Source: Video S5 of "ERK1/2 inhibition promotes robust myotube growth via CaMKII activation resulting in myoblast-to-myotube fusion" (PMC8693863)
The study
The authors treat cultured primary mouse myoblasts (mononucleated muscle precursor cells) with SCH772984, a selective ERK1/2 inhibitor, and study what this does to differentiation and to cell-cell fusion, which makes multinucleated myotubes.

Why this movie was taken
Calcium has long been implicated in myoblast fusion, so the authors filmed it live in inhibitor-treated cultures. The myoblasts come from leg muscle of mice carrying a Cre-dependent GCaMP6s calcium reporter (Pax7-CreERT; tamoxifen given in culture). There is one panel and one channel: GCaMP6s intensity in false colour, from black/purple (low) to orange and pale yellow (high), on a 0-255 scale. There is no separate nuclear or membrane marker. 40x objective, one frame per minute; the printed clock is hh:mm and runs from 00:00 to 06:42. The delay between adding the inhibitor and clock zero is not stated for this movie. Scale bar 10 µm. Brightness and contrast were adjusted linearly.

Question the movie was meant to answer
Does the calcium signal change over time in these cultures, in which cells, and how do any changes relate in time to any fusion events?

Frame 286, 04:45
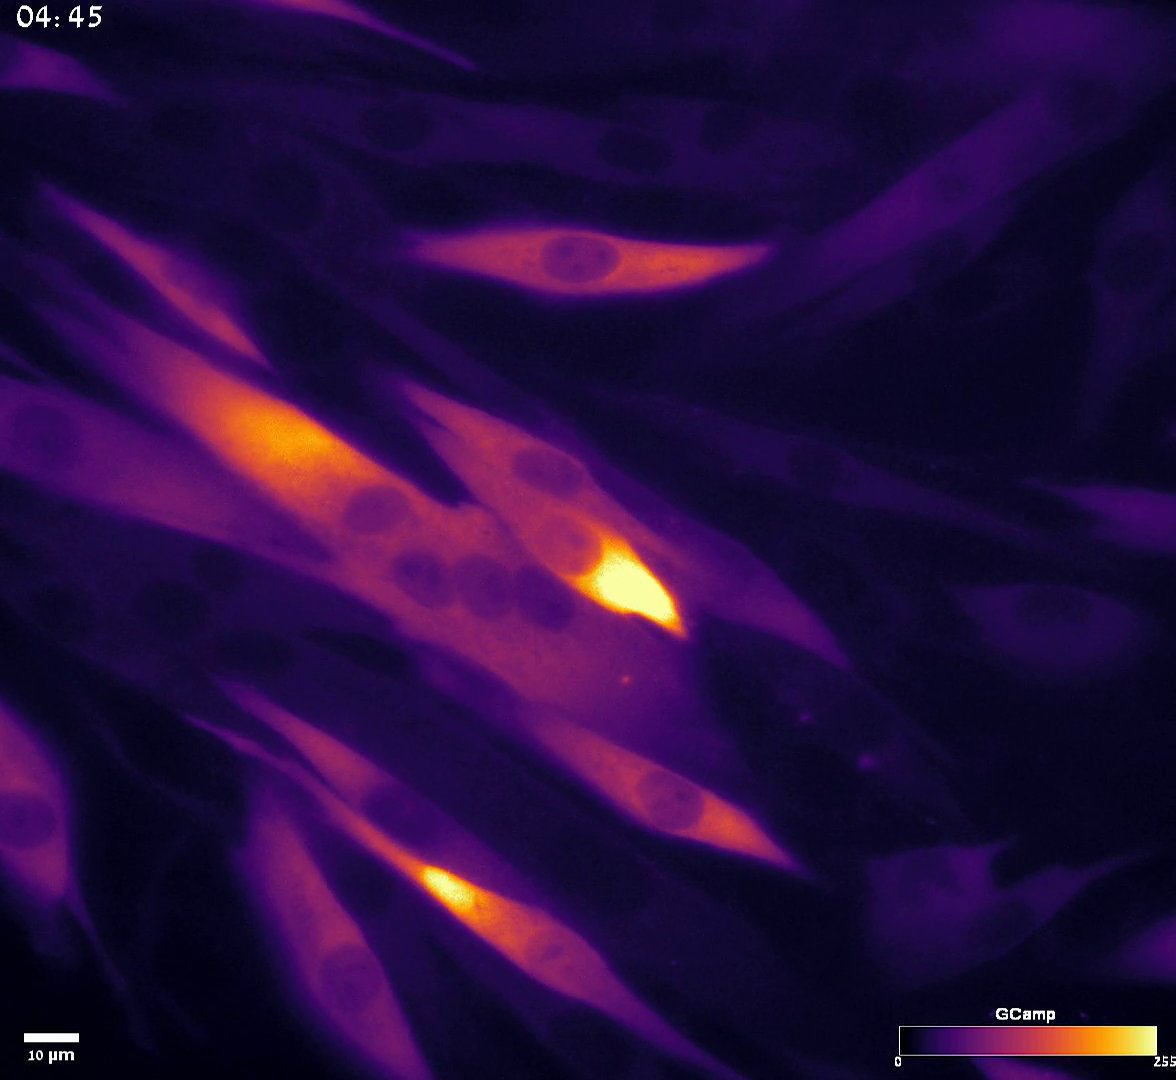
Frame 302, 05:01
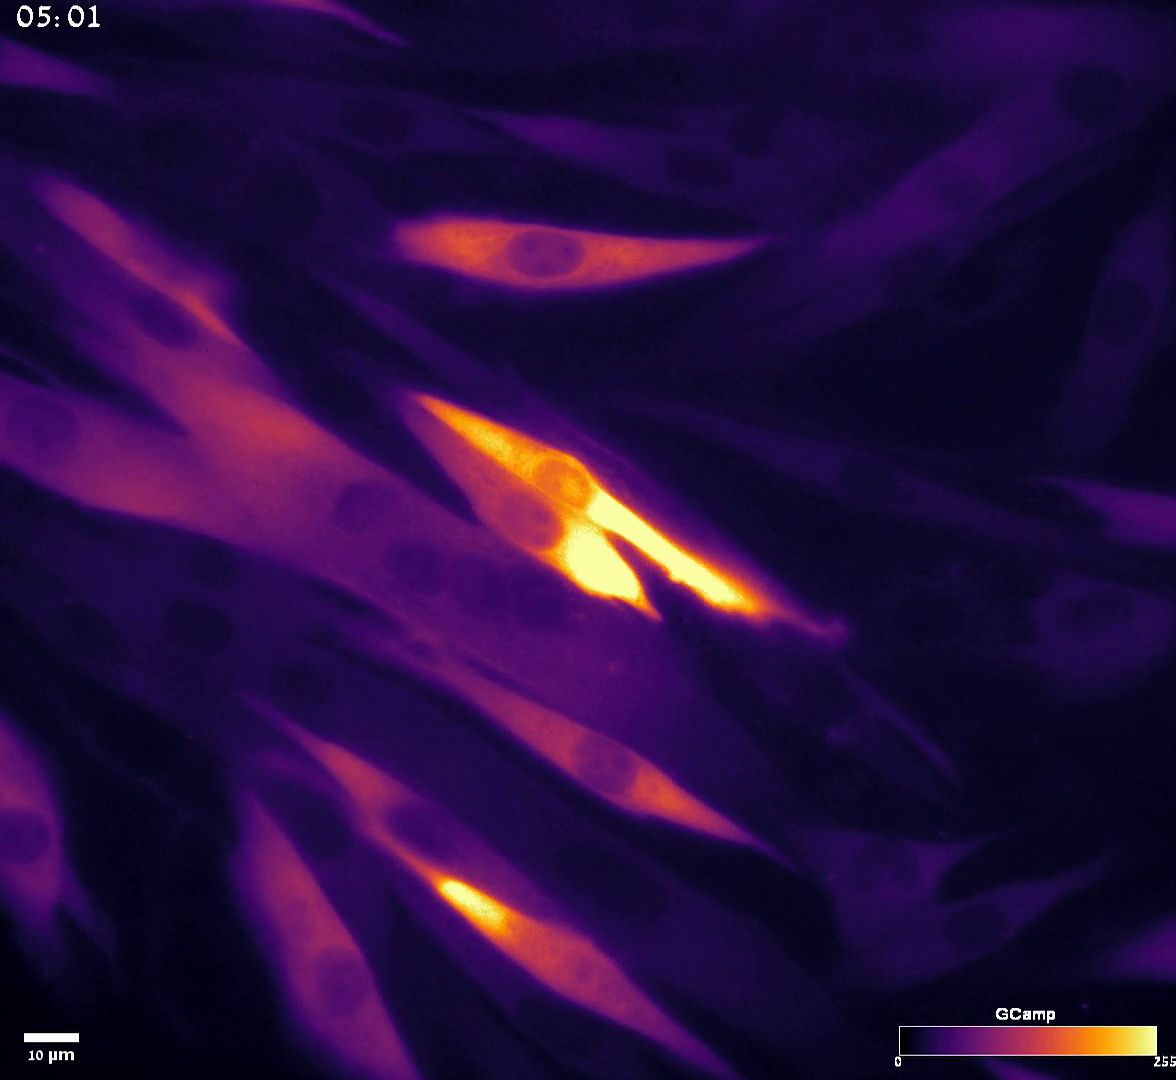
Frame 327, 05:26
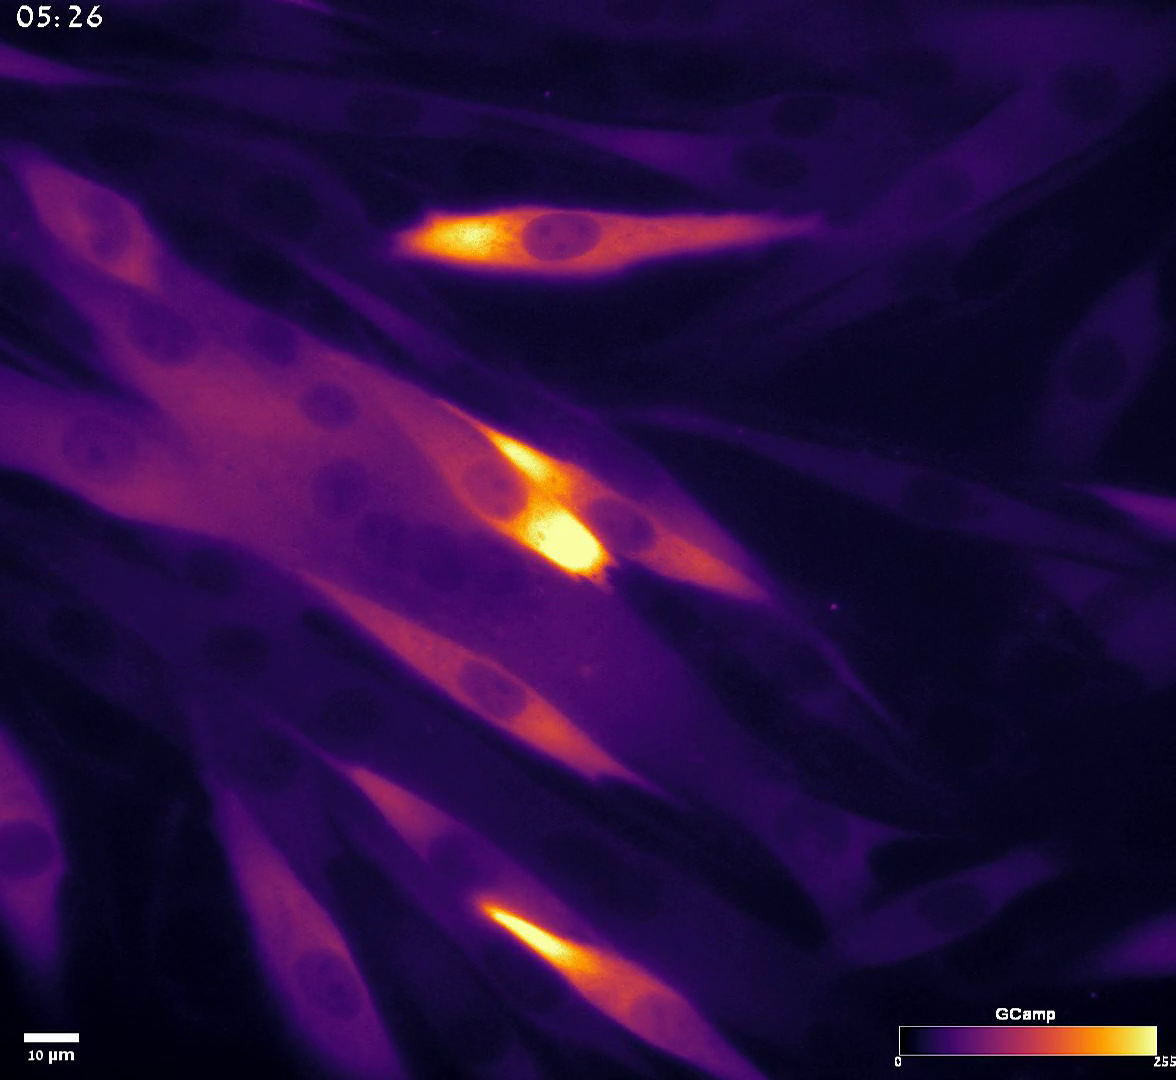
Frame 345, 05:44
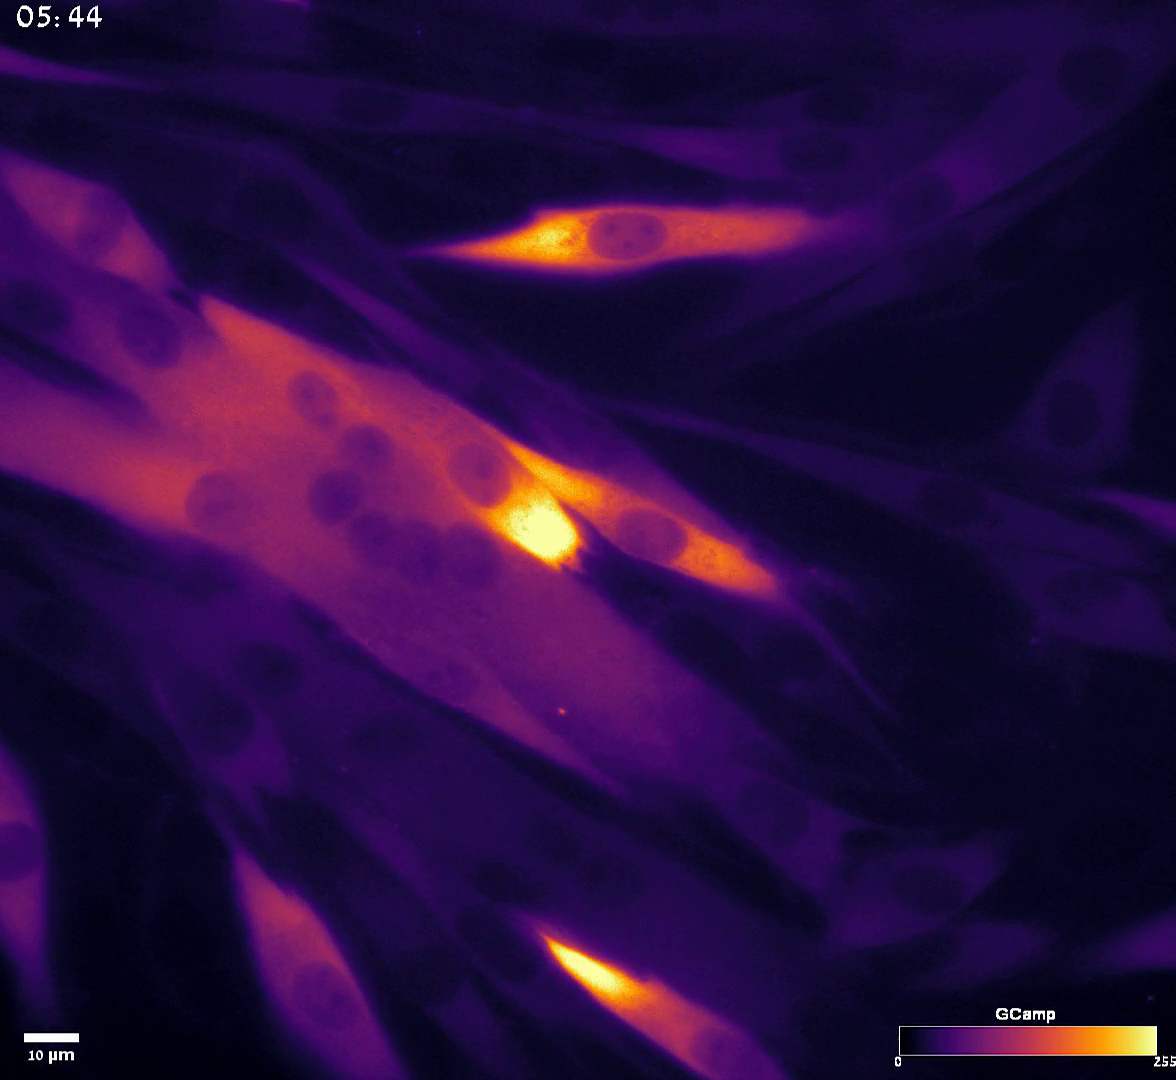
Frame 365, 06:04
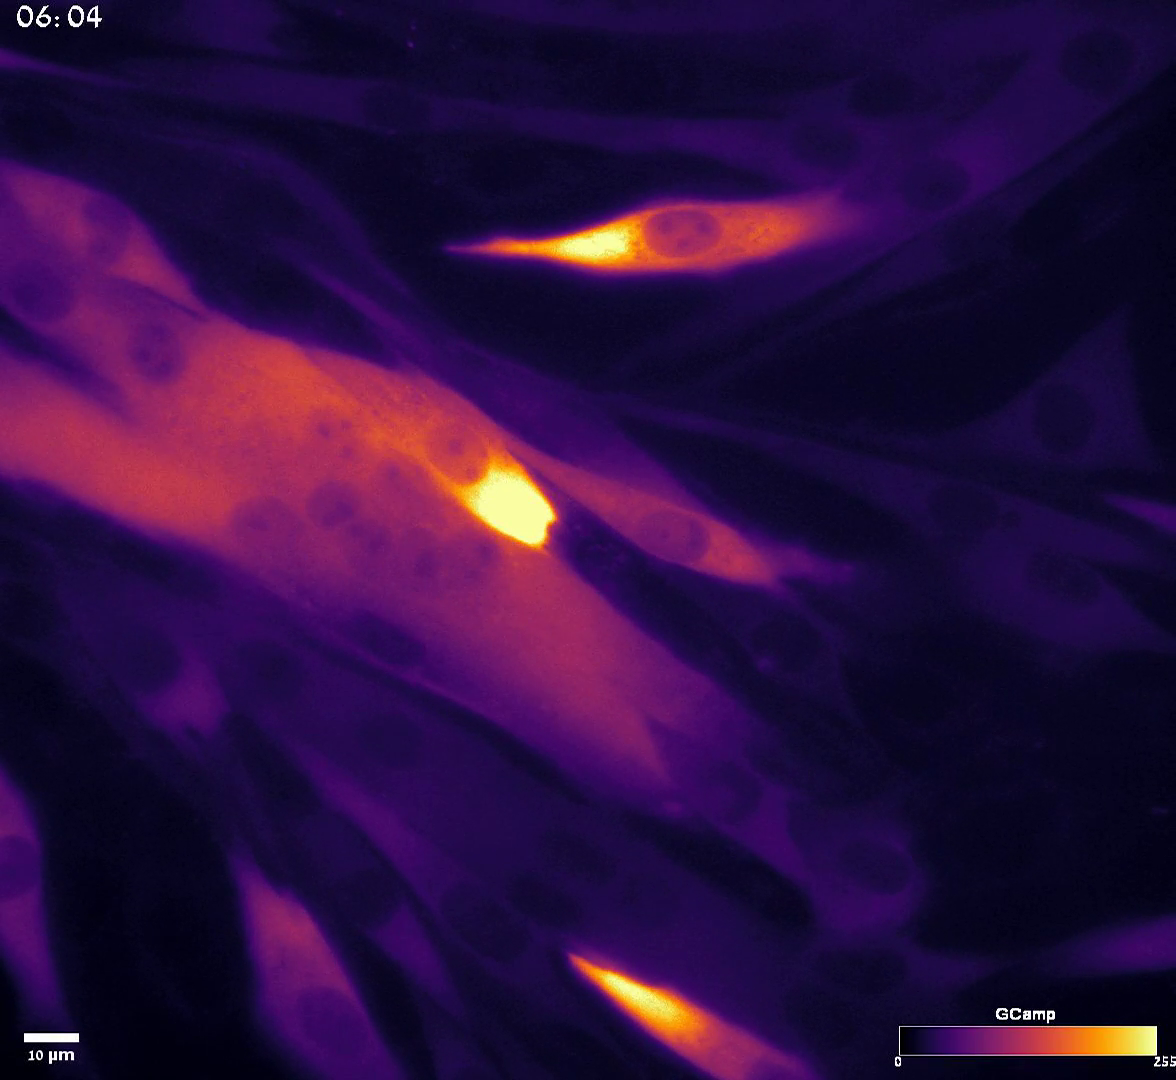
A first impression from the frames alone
The high-GCaMP6s pole switches ends when the cell reverses its direction of travel. Seen: from about 04:24 to 05:56 the nucleus travels away from the upper-left process, by roughly 30 µm judged by eye. From 04:58 that process, which is then the trailing end, is the hot one. After about 06:04 the nucleus moves back the other way by roughly 15-20 µm. The old hot process is now dim and the opposite arm, now trailing, is the brighter end. Both ends are bright around 05:33, before the turn. The notes called the hot process the front, but nuclear motion makes it the rear. Inference: calcium polarity may be re-set with migration polarity, and the new rear may start to brighten before the turn. A fixed thick region or a fixed sensor pool would not be expected to swap ends. Known: rear-high calcium gradients are reported in migrating cells, but a switch within one fusion-competent myoblast is not explained by the background.

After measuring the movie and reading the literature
Calcium's bright end switches as muscle cells reverse
In two of two tracked muscle precursor cells that turned around, the end with the brighter calcium signal switched to the new rear, and a clear difference appeared only at or after the turn.

The test that would settle this, a volume dye beside the calcium sensor, cannot be run on this movie. What follows is a count of 2 of 2 reversals among four tracked cells in one field.

Myoblasts about to fuse crawl back and forth along one another, and some have one very bright calcium-reporter end. The reader said that in one cell the bright end swaps when the cell turns. That is confirmed. Its nucleus travelled 32 µm away from the upper-left arm, turned at frame 363 and came back 15 µm. The left arm, first trailing, was up to about 1.8-fold brighter; during the return the right arm was about 1.6 to 1.75-fold brighter, in all three sampling windows. The stage did not drift.

A second, cleaner case was missed. The isolated spindle cell above moved left, turned at frame 311 and moved right; its left end, now the rear, rose from about 113 to above 210 while the right end hardly changed. Two cells that did not turn kept a bright rear in 94% and 99% of moving frames while travelling in opposite directions.

The reader suggested that the new rear brightens before the turn. The measurements go against this. The two ends became equal 21 and 12 minutes early, but a sustained excess at the new rear appeared only at or after the turn in both cells, and in the neighbour the rear brightened after about 9 µm of travel. Nor is a bright rear needed for movement: the upper cell crawled for over two hours earlier without one.

Whether the signal is purely calcium is open. In the target, a one-frame flash made the usually dim arm the brighter one, so that arm was not short of sensor or volume. In the upper cell, brightness rose more than width, but its nuclear reading also rose, so rounding up or a general rise may contribute. The target also touches a neighbour moving in its return direction and may be partly towed. The mechanism is untested.

The paper uses this movie for a calcium pulse before myotube growth; neither the text, Figure 2E nor the supplements mention bright ends of single cells. Rear-high calcium is already established in migrating C2C12 myoblasts (PMC7593626) and reviewed (PMC8158756). What is left as new is the switch within one myoblast as it reverses, which I did not find in the papers read. I judge it a modest new case of a known polarity.

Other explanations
1. Thickness change as the new rear rounds up (about 25% as the main cause). For: widefield, one channel; the target's left arm thins after frame 350; the upper cell's width-integrated left signal also rose, 906 to 1909 (frames 290-350), with left width up from 8.9 to 11.2 µm and its nuclear reading from 80 to 106, which rounding up or a general rise would both give. Against: the frame-302 flash, and brightening larger than the width change.

2. Neighbour glow or towing (about 10%, target only). The neighbour moves left at about 15-18 µm/h while the target returns at 20-26 µm/h, so the return may be partly a tow. Glow would brighten the left arm, but it dimmed. The upper cell has no such contact.

3. Coincidence of slow pole fluctuations with two turns (about 5-10%). Traces are strongly autocorrelated and only 2 reversals exist.

4. Display, drift or repeated frames: excluded. Saturation only understates ratios.

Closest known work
Nearest: PMC7593626 (opened). Migrating C2C12 myoblasts at a scratch edge have calcium rising from leading edge to rear by ratiometric Fluo-4/Fura Red, lost on syndecan-4 knockdown. Same kind of cell and same polarity, better controlled than here. Left as new: following single primary, ERK-inhibited myoblasts through a reversal and seeing the bright end change.

PMC8158756 (review, opened): rear-high gradient reported for three decades, with front-localised pump and rear entry as mechanisms; no reversal found in the passages read.

PMC10741634 (opened): untreated migrating C2C12 have less calcium at the front than the centre; Piezo1 activation raises it at the front and also the rear; no direction switching in the passages read.

PMC8595366 (opened for calcium only, no match): reversal of neutrophil-like cells, controlled by myosin II at the rear; no calcium.

From memory, not tested: older eosinophil and Slit2 neuron work may describe gradients that move with turns; searches did not retrieve it. This limits the novelty claim.

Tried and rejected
Lead of calcium over the turn: zero crossings at -21 and -12 min suggested it, but the sustained-threshold test put the new-rear excess at or after the turn in 2 of 2, and the neighbour's rear brightened after it began to move; lag correlations are too broad. Dropped.

Rear-high calcium as a rule for all moving cells: rejected by the upper cell's first two to three hours.

Flicker as proof of calcium: larger in the bright arm in most but not all windows; not used.

Volume control in dye movies: mmc2 too low in magnification; mmc3 has few labelled single cells, saturated or cut by the frame; mmc7 shows actin and nuclei. No dye profile measured.

First colour inversion gave no output.

